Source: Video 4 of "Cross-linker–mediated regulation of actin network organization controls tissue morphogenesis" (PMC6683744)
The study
The authors film cellularization, when plasma membrane furrows grow inward between the nuclei of the early embryo and divide it into cells. They test how proteins that cross-link actin filaments affect the actomyosin network at the leading edge of the furrows.

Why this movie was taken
It shows an embryo depleted of the cross-linker Fimbrin (YFP-tagged Fimbrin degraded using an anti-GFP nanobody), for comparison with control and other mutant embryos. Grayscale is Sqh::mCherry, a myosin-II probe. Live confocal imaging. Upper panel: top view of the basal network; the dark holes in it are called basal openings. Lower panel: sagittal section, apical side up. Top left: furrow ingression depth in µm; top right: time. About 0.9 min per frame, 0 to 28 min. Scale bars 20 µm.

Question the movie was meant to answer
How do the shape and size of the basal openings, and the myosin-II network around them, behave as the furrow deepens when Fimbrin is depleted?

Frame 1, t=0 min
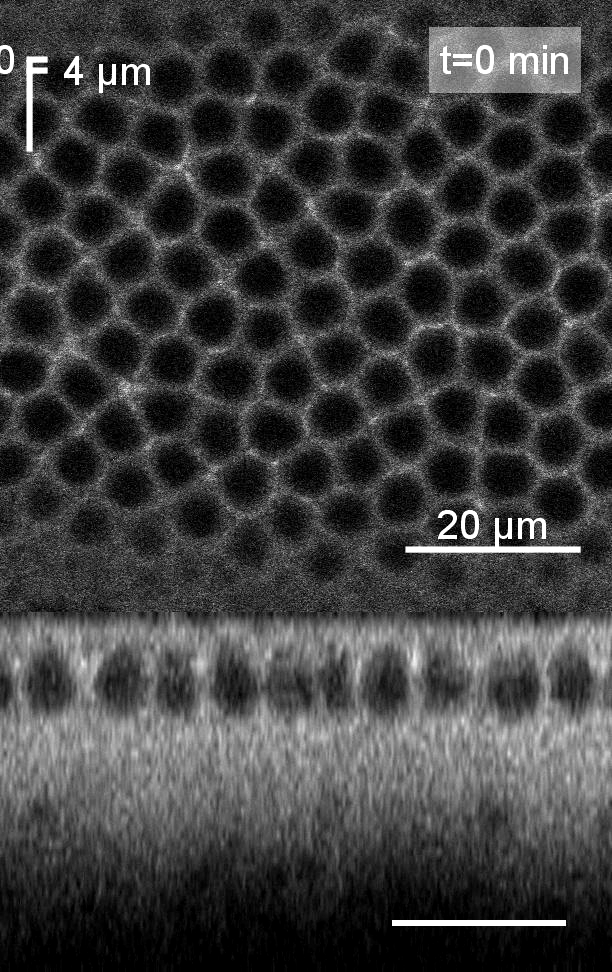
The embryo is a syncytium turning into an epithelium: membrane furrows push inward between the nuclei of the cortical layer, and actin and myosin-II concentrate at their leading edges. In normal embryos these edges form a continuous, roughly hexagonal network under tension. It later reorganizes into separate rings around each basal opening, which constrict to narrow the base of each forming cell. Cross-linkers determine how filaments are bundled and how myosin's pulling is transmitted. Fimbrin, a short cross-linker that packs filaments into tight parallel bundles, has been degraded here, so the movie tests whether the openings still round up and constrict, and whether the network stays uniform.

Cellularization has just begun, with furrows about 4 µm deep. The sagittal section shows one row of nuclei, dark because they exclude the myosin probe, with Sqh streaks starting to descend between them. Many of the round holes in the top view are therefore probably nuclear profiles, which makes their roundness poor evidence of ring contraction. Myosin-II already links neighbours into a shared meshwork, with brighter patches at some edges and junctions, but much Sqh remains diffuse in the cytoplasm, suggesting that recruitment to the furrow tips is still incomplete. No defect from Fimbrin loss can be judged yet.

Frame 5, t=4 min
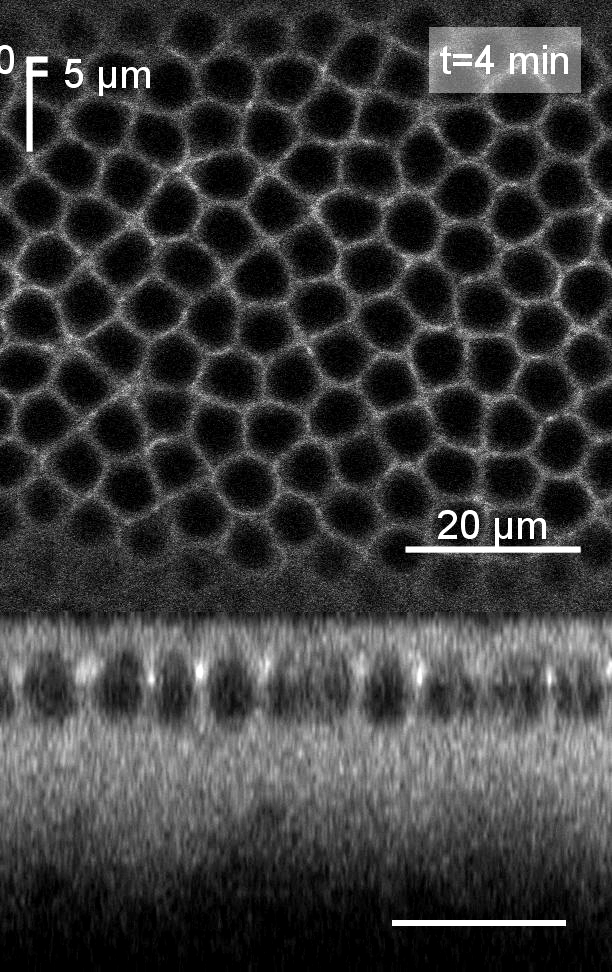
Myosin-II is now concentrating at the furrow tips and knitting them into a tensile network, while the furrows themselves advance only about 1 µm, from 4 to 5 µm. In section, the faint Sqh streaks between nuclei have condensed into compact bright foci beside the upper part of the nuclei. En face, the broad hazy borders have sharpened into thin lines, most clearly after 2 min, though the small change in imaged depth may contribute.

Some openings begin to trade a round outline for straighter edges meeting at vertices, and some edges line up across several cells, but most openings are still nearly round. That suggests neighbours are starting to pull on one another through shared edges, rather than each opening contracting on its own ring; the openings even look about a seventh larger in area as their borders thin. Nuclei still occupy this level and may limit the shapes.

Fimbrin depletion therefore does not block myosin recruitment or network assembly. The study's control embryo has similar openings and similarly uneven Sqh at 5 µm, so no defect shows yet.

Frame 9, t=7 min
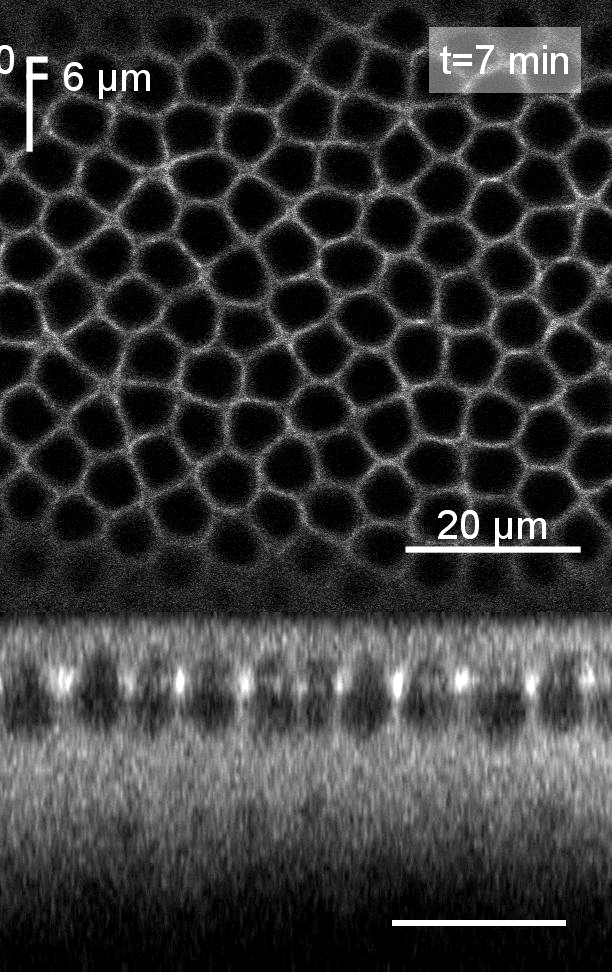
Myosin-II keeps loading onto the furrow tips and the network tightens, while ingression stays slow, from 5 to 6 µm. In section, the Sqh foci between nuclei grow brighter and more regular. En face, the borders gain contrast against darker openings, a gradual change that fits continued recruitment, although the slightly deeper imaging plane may add to it.

The network pulls as a connected sheet. The same bright vertices persist throughout, and openings beside them are drawn into points, giving teardrop and wedge shapes next to rounder ones. Neighbours keep their contacts, so edges are probably adjusting length and angle under unequal tension rather than rearranging. Most openings do not visibly shrink, and myosin still runs along shared borders rather than forming a separate ring around each opening.

Without Fimbrin, the network can therefore still accumulate myosin and probably transmit force. Constriction has not begun, but the nuclei still fill this level, so that alone is not a defect.

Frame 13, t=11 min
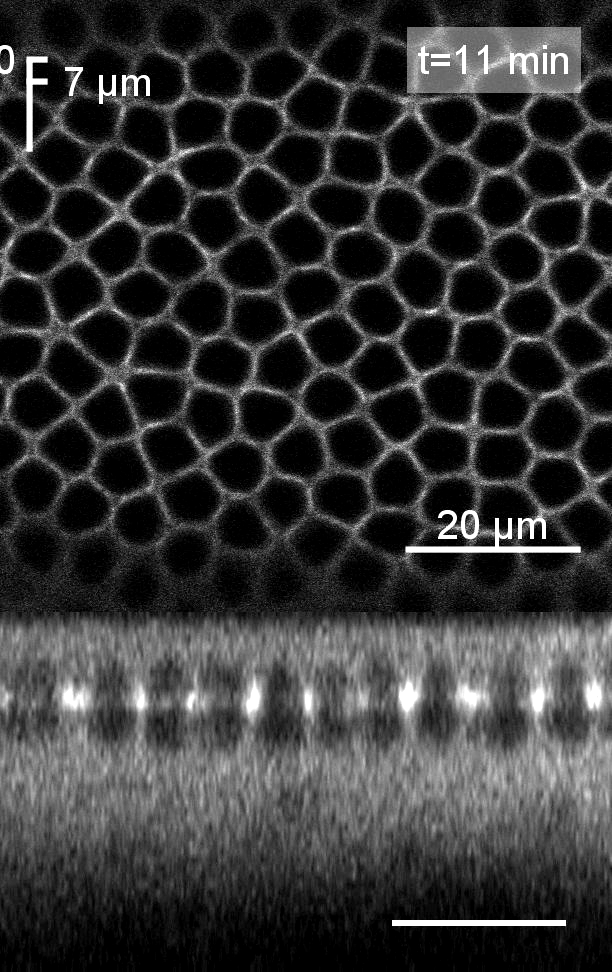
Myosin-II continues to build up at the furrow tips while the network pulls taut and its openings become more angular. Ingression is still slow, from 6 to about 7 µm. In section, the Sqh foci become brighter and more compact, and they now lie near mid-height of the nuclei, so each opening still surrounds a nucleus near its widest part. That probably limits constriction, and nearly all openings indeed keep their size.

En face, the borders thin to about 0.8 µm and stand out more sharply, and neighbours retain their contacts. Edges straighten and corners sharpen in many openings, and Sqh becomes fainter in the corners than along the edges. Each border still carries a single line of Sqh, so neighbours appear to share an edge rather than own separate rings. This supports growing, unequal tension in a shared meshwork.

Fimbrin-depleted furrows therefore sustain myosin accumulation and network connectivity. In the study's control embryo the openings start to round up at about this depth, whereas here they are still gaining corners, a first sign that the hexagonal phase lasts longer without Fimbrin.

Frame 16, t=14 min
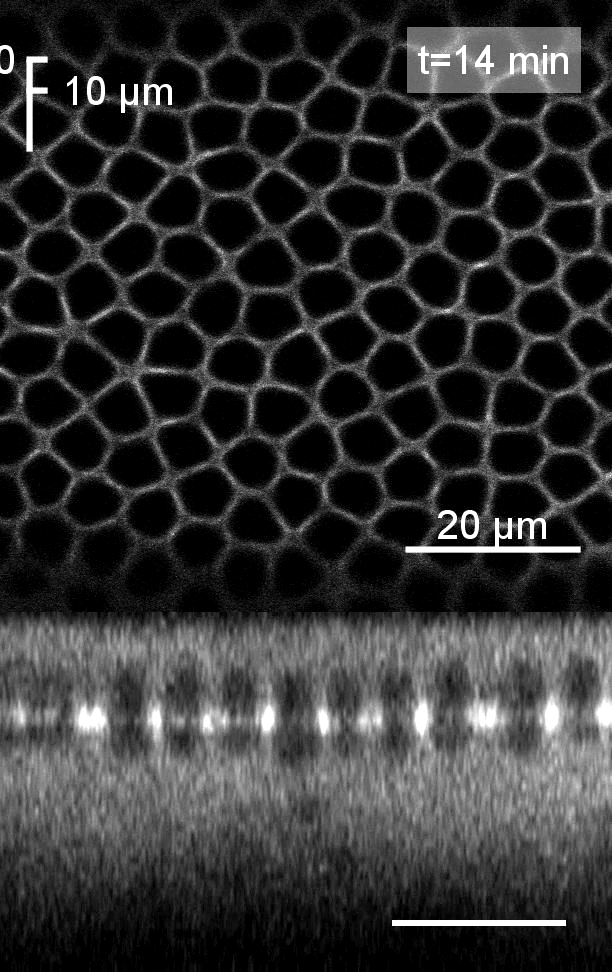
Furrow ingression speeds up: the tips advance from 7 to 10 µm in about 3 min, roughly 1 µm per minute, against 3 µm over the first 11 min. In normal embryos too, a slow phase gives way to a faster one, so Fimbrin loss does not prevent this switch. In section, the Sqh foci move from near mid-height to the lower half of the nuclei and stay bright and compact, so myosin travels with the advancing tips.

The network stays hexagonal as it deepens. The openings are more angular than at any earlier point, with straight sides and pointed corners, and they keep both their size and their neighbours. Nearly every border is still a single thin line of Sqh, with fainter signal in the corners, so the shared edges have not resolved into individual rings; paired foci in section can arise where the cut passes near a vertex. In the study's control embryo at 10 µm the openings are clearly rounder and already somewhat smaller. Fimbrin depletion therefore probably delays the change from shared edges to rings, although the nuclei still occupy the openings here as in the control.

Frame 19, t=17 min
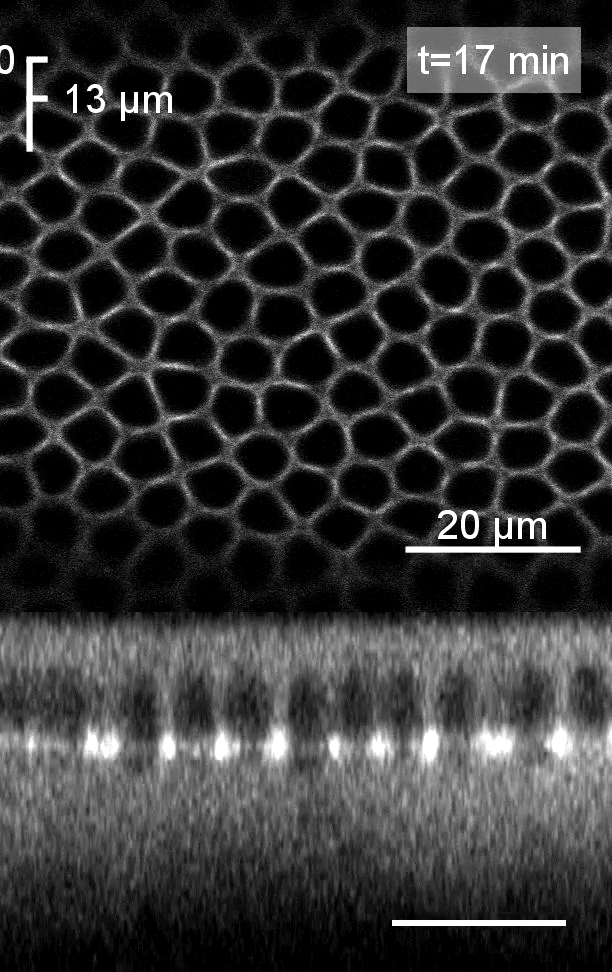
The openings begin to narrow while the fast phase continues: the furrow tips advance from 10 to 13 µm, still about 1 µm per minute, and carry their myosin-II to the bases of the nuclei. In section, the Sqh foci stay bright and compact as they reach this level, with only traces of nucleus below most of them. The openings therefore now surround the narrowing ends of nuclei, so the nuclei should resist constriction less.

Nearly every opening loses some area, about 9% on average. Roughly half of this matches the closer spacing of the cells as the network moves deeper into the curved embryo; the rest is probably early contraction. The openings do not round up as they shrink: wedges and teardrops persist at the same vertices, a few openings look more stretched, and most borders remain a single line of Sqh with fainter corners. The shared meshwork is therefore probably still under tension along its edges. In the study's control embryo the openings are already mostly round at 12 to 14 µm, so lasting angularity at this depth is the expected sign of a prolonged hexagonal phase without Fimbrin.

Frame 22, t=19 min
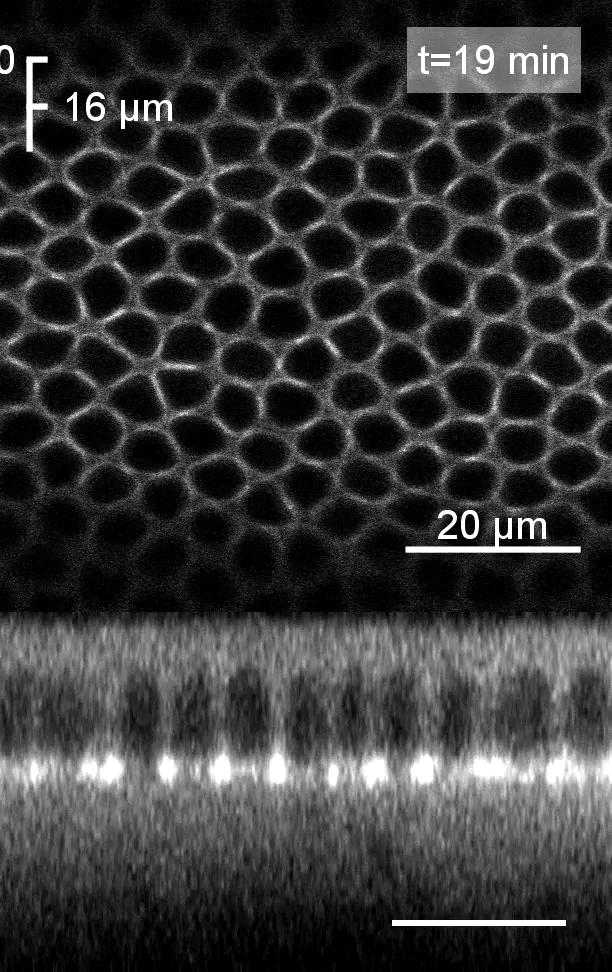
The furrow tips have now cleared the nuclei, and the openings narrow faster, losing about 14% of their area. Ingression stays fast, from 13 to 16 µm, and in section the Sqh foci lie just below the nuclear bases. With the nuclei no longer filling them, myosin contraction can probably reshape the openings more freely.

En face, the borders start to widen, from about 0.9 to 1.0 µm, and their corners fill with faint Sqh. Many openings begin to lose their sharpest corners, but only a small minority of borders show two separate rims, so the resolution of shared edges into individual rings is just starting. In section, some foci broaden or are joined by fainter signal, as expected if the tips widen basally, though where the section cuts the network also matters.

The change is gradual and uneven. Wedges and straight, bright edges persist beside nearly round openings, so shared tension probably remains. In the study's control embryo the openings are mostly rounded at 16 µm, but only about a tenth smaller. Fimbrin depletion thus delays rounding more than it delays narrowing.

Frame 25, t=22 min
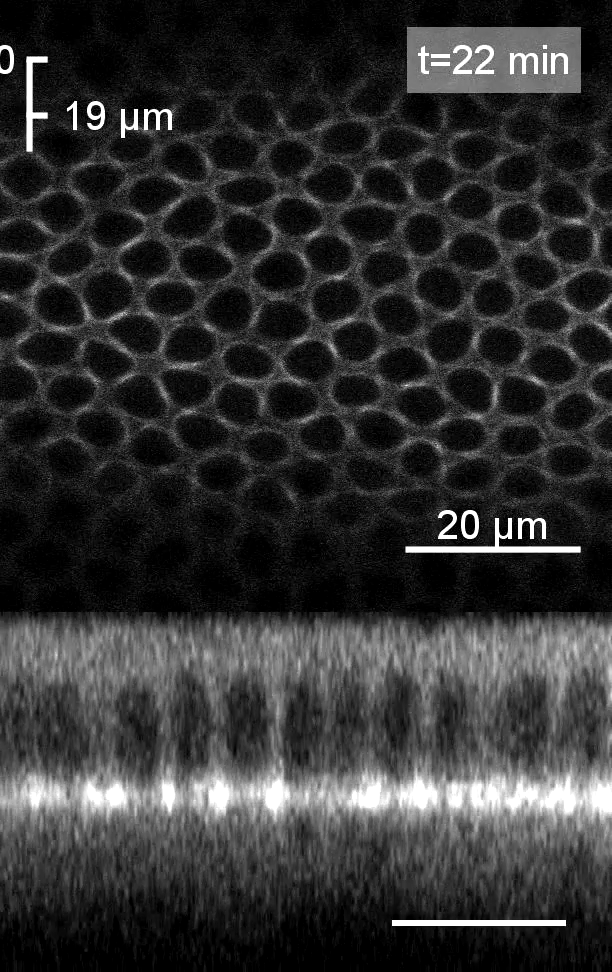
The openings lose corners and keep narrowing, by about 15% in area, while the furrows hold their fast pace, advancing from 16 to 19 µm and leaving the nuclear bases further behind. The Sqh bands and corners between openings widen, from about 1.0 to 1.3 µm, and separate rims become visible on more borders, though still a minority. Several wedges, including those by the persistent bright edges, have blunted corners. This fits tension shifting from shared edges to contraction around each opening, as the furrow bases broaden beneath the cells.

In section, the separate Sqh foci spread into a nearly continuous band, partly because broader bases and smaller openings leave fewer gaps, partly depending on where the section cuts the rings. This basal band is at least as bright as at any earlier time, so myosin has not visibly left the network; the dimmer en face view is no evidence of loss, because its brightness appears to be scaled image by image.

Most openings are still wide, and many are becoming oval, longer along the embryo's in-focus strip. Some teardrops and straight edges persist, so the transition to rings is uneven and, compared with the study's rounder control at the same depth, late.

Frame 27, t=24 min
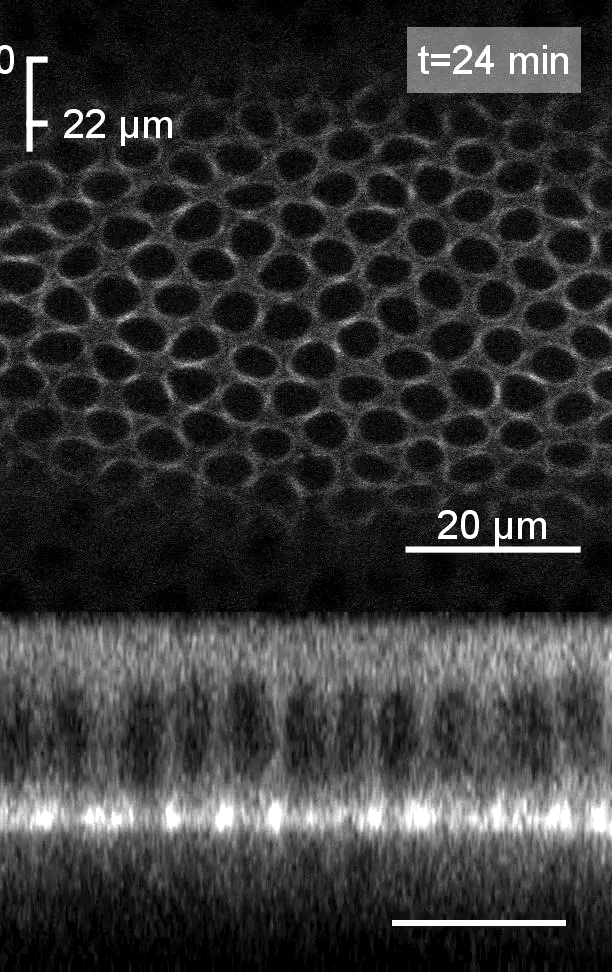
The openings keep tightening steadily while ingression stays at least as fast, with the furrow tips advancing from 19 to 22 µm. Each opening loses roughly an eighth of its area in about 2 min and becomes smoother in outline, more oval than round. The faint Sqh bands and corners between openings broaden, and about a quarter of borders now show two separate rims. This fits each ring contracting on its own rim as the furrow bases widen. No opening closes or visibly changes neighbours, so constriction is a gradual, tissue-wide process.

In section, the basal Sqh still forms a nearly continuous band set with brighter spots. Its brightest spots weaken only slightly, so narrowing proceeds with myosin near its highest level at the furrow bases, without further visible build-up.

A few straight, brighter edges and flattened openings persist at the same places, so shared tension has probably relaxed without disappearing. By this depth most openings have lost the angular look that set them apart from the study's control embryo, so the change to rings appears delayed by Fimbrin loss, not blocked.

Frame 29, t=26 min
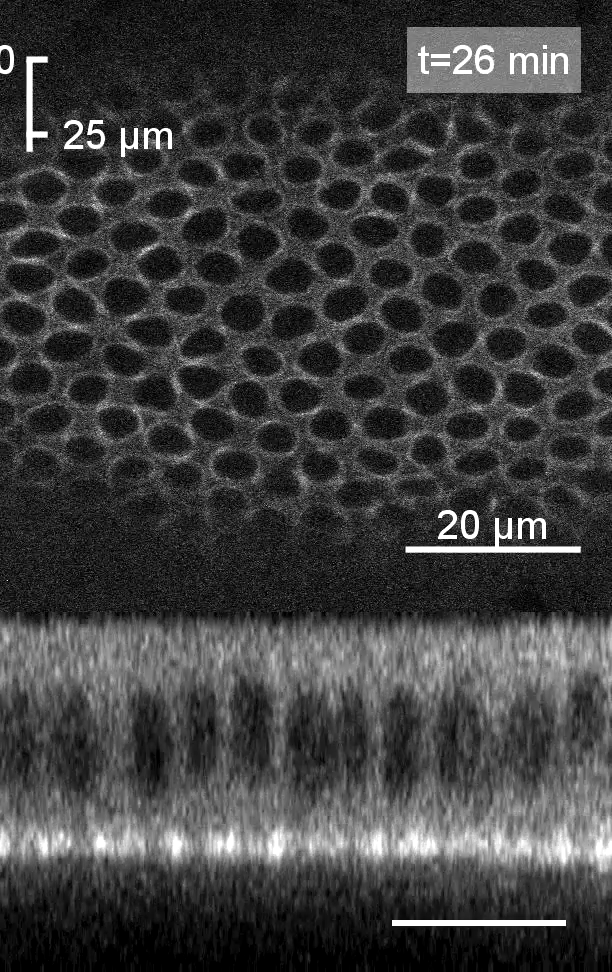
The openings keep tightening while the furrow tips advance from 22 to 25 µm, still in the fast phase. Nearly every opening shrinks, again by about an eighth in 2 min, and the Sqh-filled bands between neighbours widen to about 1.6 µm, with two separate rims now visible on more than a third of borders. That fits continued ring contraction as the furrow bases broaden and narrow the cytoplasmic link between each forming cell and the yolk. Closer cell spacing at this depth accounts for part of the shrinkage. All openings remain clearly open and keep their neighbours.

Their shapes still vary. Many are oval rather than circular, and a few flattened ones lie beside the persistent brighter edges, so contraction is probably still uneven around individual rims.

Sqh becomes less concentrated on the rims, which now stand out less from the bands between them. In section the basal foci dim and the band thins, while the apical cytoplasm stays about as bright. Bleaching alone should dim both. Myosin may be leaving the network, but light loss with depth could account for much of this: diffuse Sqh was already only about half as bright at 23 µm as at 13 µm in the first image.

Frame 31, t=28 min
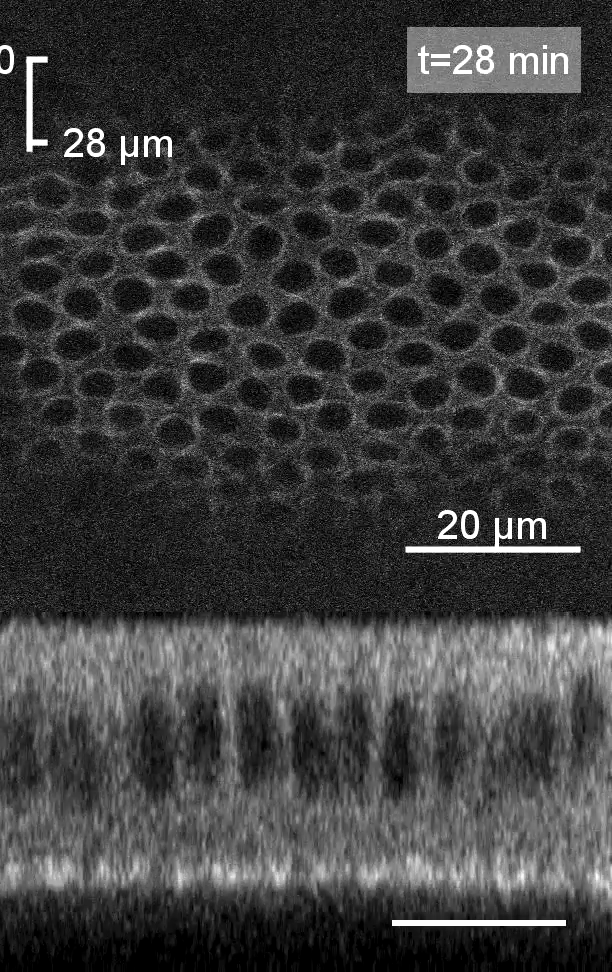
The basal openings keep narrowing, losing nearly a fifth of their area in about 2 min, while the furrow tips keep their fast pace from 25 to 28 µm. They are now about 3.5 µm across, the Sqh bands between them have widened to about 1.8 µm, and about half of the borders show two separate rims, yet all openings stay open. Most are oval and a few flattened ones persist, so contraction probably remains uneven around individual rims.

The Sqh signal continues to fade from the furrow bases: in section the bright foci weaken stepwise into a thin, patchy line, while the apical cytoplasm stays bright. Myosin may be leaving the network, though deeper imaging contributes, and the study's control embryo fades at this depth too. In normal embryos, late ring constriction is reported to depend more on actin regulators such as cofilin, anillin, septin and Fimbrin itself than on myosin (PMC8081525); continued narrowing here could thus rest on actin, which is not visible.

Fimbrin-depleted embryos thus assemble a network, keep it angular for longer than normal, then form separate rims and narrow to nearly the size of the control openings at 27 µm. In this embryo the delay falls on rounding, not on furrow advance or late narrowing.

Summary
Cellularization divides the syncytial embryo as furrows grow inward between nuclei. Actomyosin at the furrow tips first forms a shared network, then separate rings that narrow each cell's base. With Fimbrin depleted, Sqh is mostly diffuse at 0 min (4 µm), then condenses at the tips into a connected meshwork whose openings grow steadily more angular until about 14 min (10 µm). Straight shared edges and pointed corners suggest that neighbours pull unequally on one another.

Ingression speeds up after about 11 min to 1 µm per minute, and to nearly 1.5 µm per minute after 22 min. Openings start to narrow between 14 and 17 min as the tips reach the nuclear bases, but stay angular to about 15 µm. Once the tips clear the nuclei (19 min, 16 µm), corners blunt, borders widen and separate rims appear, on about a quarter of borders at 24 min and half at 28 min. Basal Sqh in section is brightest around 21 to 23 min and has faded by 28 min, through myosin loss, depth or both. All openings remain open.

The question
As the furrow deepens, openings go from round nuclear profiles (0 min) to angular polygons in a continuous network (11 to 17 min), then to separate, mostly oval openings (24 to 28 min). Their diameter is about 5.6 µm at 11 min, 5.3 µm at 17 min and 3.5 µm at 28 min. Area falls by about 60%; the cells' own spacing area falls by about 30%, so the opening's share of each cell roughly halves, from 65 to 35%. Myosin-II shifts from single shared borders toward individual rims.

Compared at equal depth with the study's control embryo, openings look alike up to about 6 µm. The control then stops gaining corners near 7 to 9 µm and rounds, whereas this embryo keeps sharpening to 10 µm and stays clearly more angular to about 16 µm. Openings are about a tenth larger than control at 10 to 16 µm but nearly equal at 27 to 28 µm. Fimbrin loss therefore prolongs the hexagonal phase and delays ring formation, while furrow advance and late narrowing proceed. This rests on one embryo of each kind here. A Fimbrin role in bundling actin into rings is a likely cause, but actin was not imaged.

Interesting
1. The nuclei lengthen from about 7 to 12 µm between 0 and 28 min, and their tops sink from about 4 to 8 µm below the surface. Basal nuclear movement is normal in cellularization (PMC12324375), but control nuclei end nearer the surface (about 4 µm) and slightly longer (about 14 µm). Fimbrin loss may alter nuclear positioning; with one embryo each, confidence is low. Measuring nuclear depth against a membrane marker in several embryos would test it.

2. Late openings (24 and 28 min) are about 1.4 times longer along the in-focus strip, probably the embryo's long axis. Control openings elongate as much along their own strip, so this is not a Fimbrin effect. Cell spacing shrinks by about 20% across the strip and 13% along it, so convergence toward the axis of a curved embryo probably explains much of it. Confidence is moderate. Curvature-corrected stacks, then laser cuts along both axes, would separate geometry from tension.

3. Openings narrow from 24 to 28 min while basal Sqh fades. Late narrowing may rely less on myosin than on actin regulators, as reported in normal embryos (PMC8081525), but that list includes Fimbrin, and narrowing here is nearly normal. Residual Fimbrin or other cross-linkers may suffice. Confidence is moderate for the fading and low for the cause. Imaging actin and myosin with a membrane reference, correcting for depth, and acutely inhibiting myosin at this stage would test it.

